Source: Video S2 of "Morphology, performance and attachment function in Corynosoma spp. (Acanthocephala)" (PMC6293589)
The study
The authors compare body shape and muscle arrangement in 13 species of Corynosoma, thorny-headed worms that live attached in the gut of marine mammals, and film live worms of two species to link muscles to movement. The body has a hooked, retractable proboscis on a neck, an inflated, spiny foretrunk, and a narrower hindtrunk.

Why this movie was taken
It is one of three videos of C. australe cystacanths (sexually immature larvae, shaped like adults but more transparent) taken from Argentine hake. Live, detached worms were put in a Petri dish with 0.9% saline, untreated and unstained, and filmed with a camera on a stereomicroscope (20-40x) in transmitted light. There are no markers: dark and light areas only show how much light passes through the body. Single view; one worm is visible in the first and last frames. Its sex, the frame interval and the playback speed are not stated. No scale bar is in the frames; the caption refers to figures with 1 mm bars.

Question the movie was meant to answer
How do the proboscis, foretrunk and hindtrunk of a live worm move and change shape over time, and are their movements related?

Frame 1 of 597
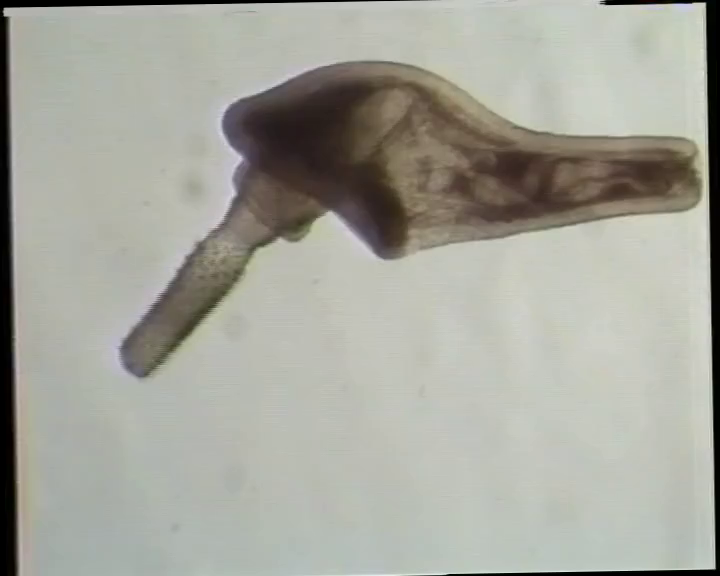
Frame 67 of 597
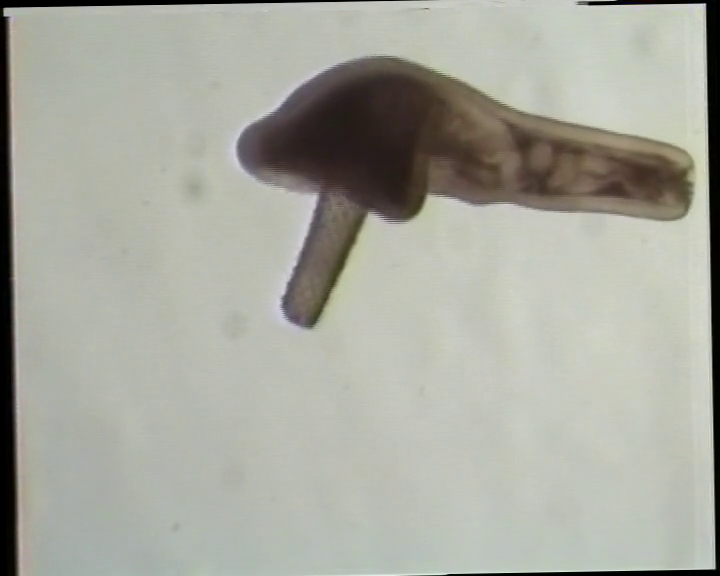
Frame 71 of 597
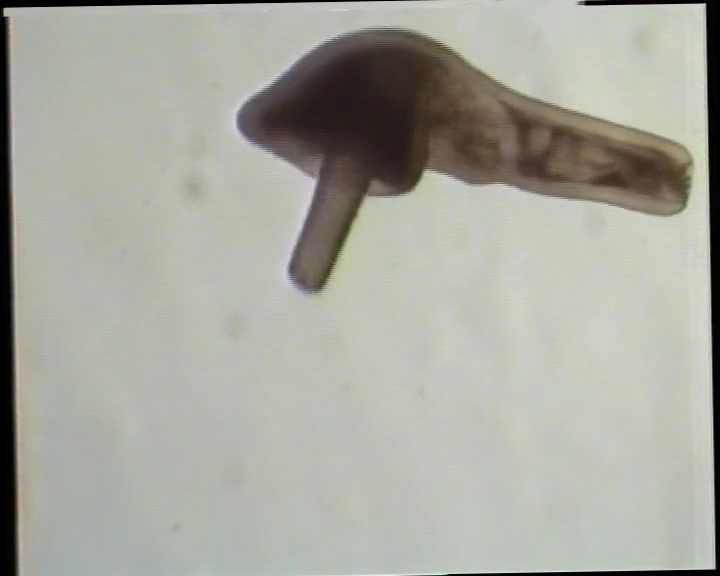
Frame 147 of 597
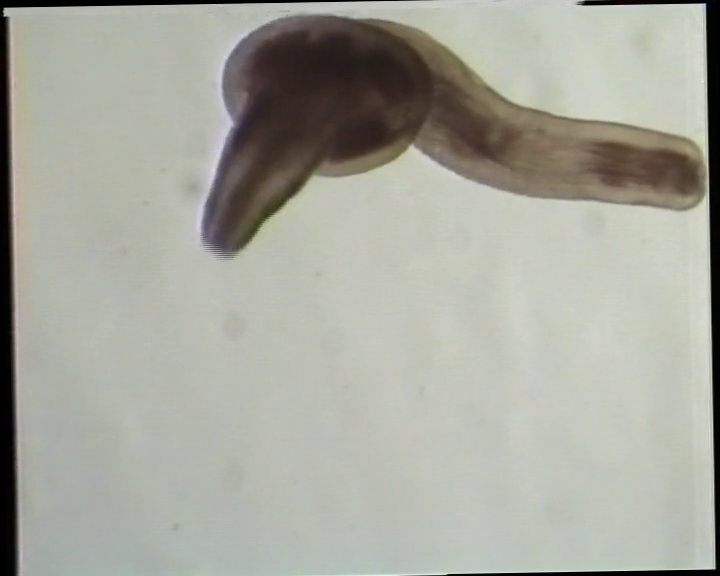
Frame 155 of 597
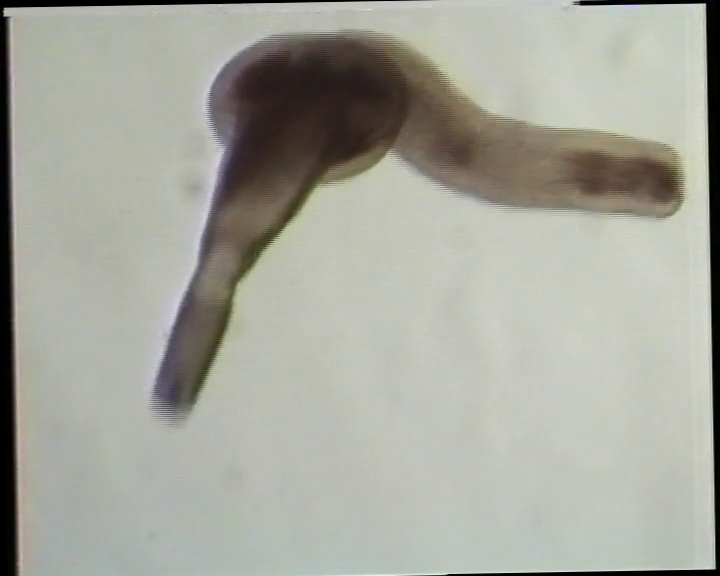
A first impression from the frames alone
The front end follows a loop: the first part in is also the first part out, so emergence is not withdrawal in reverse. In each withdrawal the neck and foretrunk front go in first, while the proboscis is still everted (about 1-23, 239-261, 477-496). The proboscis inverts only later. In both re-emergences the cone of foretrunk front and neck comes out first, with the proboscis still inverted (135-147, 386-400), and the proboscis everts last. A reversed withdrawal would evert the proboscis before the neck emerged. The notes report both orders but do not point out that together they form a one-way cycle. In burrowing animals generally, such a cycle lets one anchor hold while another part advances. My inference is that on a gut wall it would push forward, hook, haul the spiny disc onto the tissue, then unhook. It may therefore be an attachment programme running with nothing to grip, not random waving.

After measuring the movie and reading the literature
Thorny-headed worm unfolds and refolds by different routes
In six filmed cycles, this parasite's neck region came out before the hooked proboscis unrolled and, clearly in five of them, was pulled back in while the hooks were still out, a sequence the paper already describes and pictures.

The test that would decide the functional idea, a worm on gut or gel, cannot be run: no movie has a substrate. What can be tested is the order of events, and there the first reader was right.

On the way out, a blunt cone of foretrunk and neck emerges with the proboscis still rolled inside (frames 136-146 and 386-400), and the hooked proboscis then unrolls (148-160 and 403-419). On the way in, the cone is swallowed while the proboscis is still out, and the proboscis rolls in later.

The sample is smaller than it looks. This movie is Video S3, frames about 502-1098, turned by 180 degrees (18 of 18 sampled frames, mean r 0.990). Counting each event once leaves six complete cycles: five in S3, two of which are in this movie, and one in S1. They come from one or two worms.

At half proboscis length, the cone was longer on the way out than on the way in for all six cycles at the original settings. Over twelve settings, five of six cycles kept that result every time. The sixth, the first in S3, kept it in only seven; its cone barely emerges. Signed loop area was wrong once in this movie, while the same event in S3 gave the usual sign. The cone also keeps lengthening while the proboscis everts, so the steps overlap. The hooks-out pause lasted 6 to 48 frames in four measured withdrawals. In S1 the proboscis everts only partly and is still partly out at the end. Video S4 shows no emergence.

The likeliest cause is that fluid pressure pushes the front out while separate retractors pull neck and proboscis in. This is the authors' account, not something I measured: the hindtrunk thinning they describe was only 1-3 pixels near the tail.

The finding is already in the source paper. Its Results give the order and say that the proboscis may stay everted after the neck retractors act. Fig. 6 c and g show the two unlike intermediates, and Fig. 7 appears to be this footage mirrored. The supplements give the same cycle in Acanthocephalus ranae. The Discussion and Fig. 9 hold the idea that retractors haul the foretrunk onto the gut wall.

What is left as new is a plot, a few pause lengths and an untested comparison with dual-anchor burrowing. The observation is confirmed, the interpretation only partly supported, and the interest low.

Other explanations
1. A full attachment programme (push, hook, haul, unhook) with nothing to grip. The test it needs, worms on gel or gut, cannot be run: no movie has a substrate. For: pulling the neck in with hooks out is the step the paper says hauls the foretrunk onto the gut wall. Against: the passages read do not make unhooking a stage of attachment; the pause varies 8-fold (6-48 frames); S3 cycle 1 shows the order need not be strong. Whole-programme claim about 25%.

2. Geometry forces the order. Against: an everted proboscis can sit with the neck swallowed, so the reverse path is possible in principle. About 15% as main cause; untested.

3. Artefact of focus, roll or splicing. The worm rolls and refocuses at times, but the order is visible in raw frames and in 5 of 6 cycles at all 12 settings. Below 3%. Duplicate footage is real and reduces the count, not the order.

4. Random waving with no fixed order. Against: no reversed order by eye in 6 of 6 cycles; but six cycles from one or two worms is a small sample. About 5%.

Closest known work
PMC6293589 (opened; source paper): same animals, same order, same muscles, same pull onto the substratum. Left as new: only the loop plot, the pause lengths, and the label 'one-way'.

Hammond's A. ranae work (refs 9-11), read only through Additional files 1-2, originals not opened: same cycle, in a species that attaches by the proboscis alone.

PMC9923007 (opened at passages): dual-anchor burrowing, including worms that evert mouthparts; similar principle, but locomotion and no acanthocephalans in the passages read.

Searches in checks showed no closer paper among titles and openings.

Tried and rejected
First segmentation: did not isolate the proboscis; discarded. Second: jumps when neck width crosses the cut-off; signed area wrong for main 130-310, as the same event in S3 shows. Cut-off scan: weakens S3 175-375 (7/12). Hindtrunk width as evidence for squeezing: change of only 1-3 px, so dropped as support. Treating S2 and S3 as independent movies: rejected, duplicate footage. Looked for reversed order in every S1 and S3 cycle by eye: none found; S3 cycle 1 is nearest.

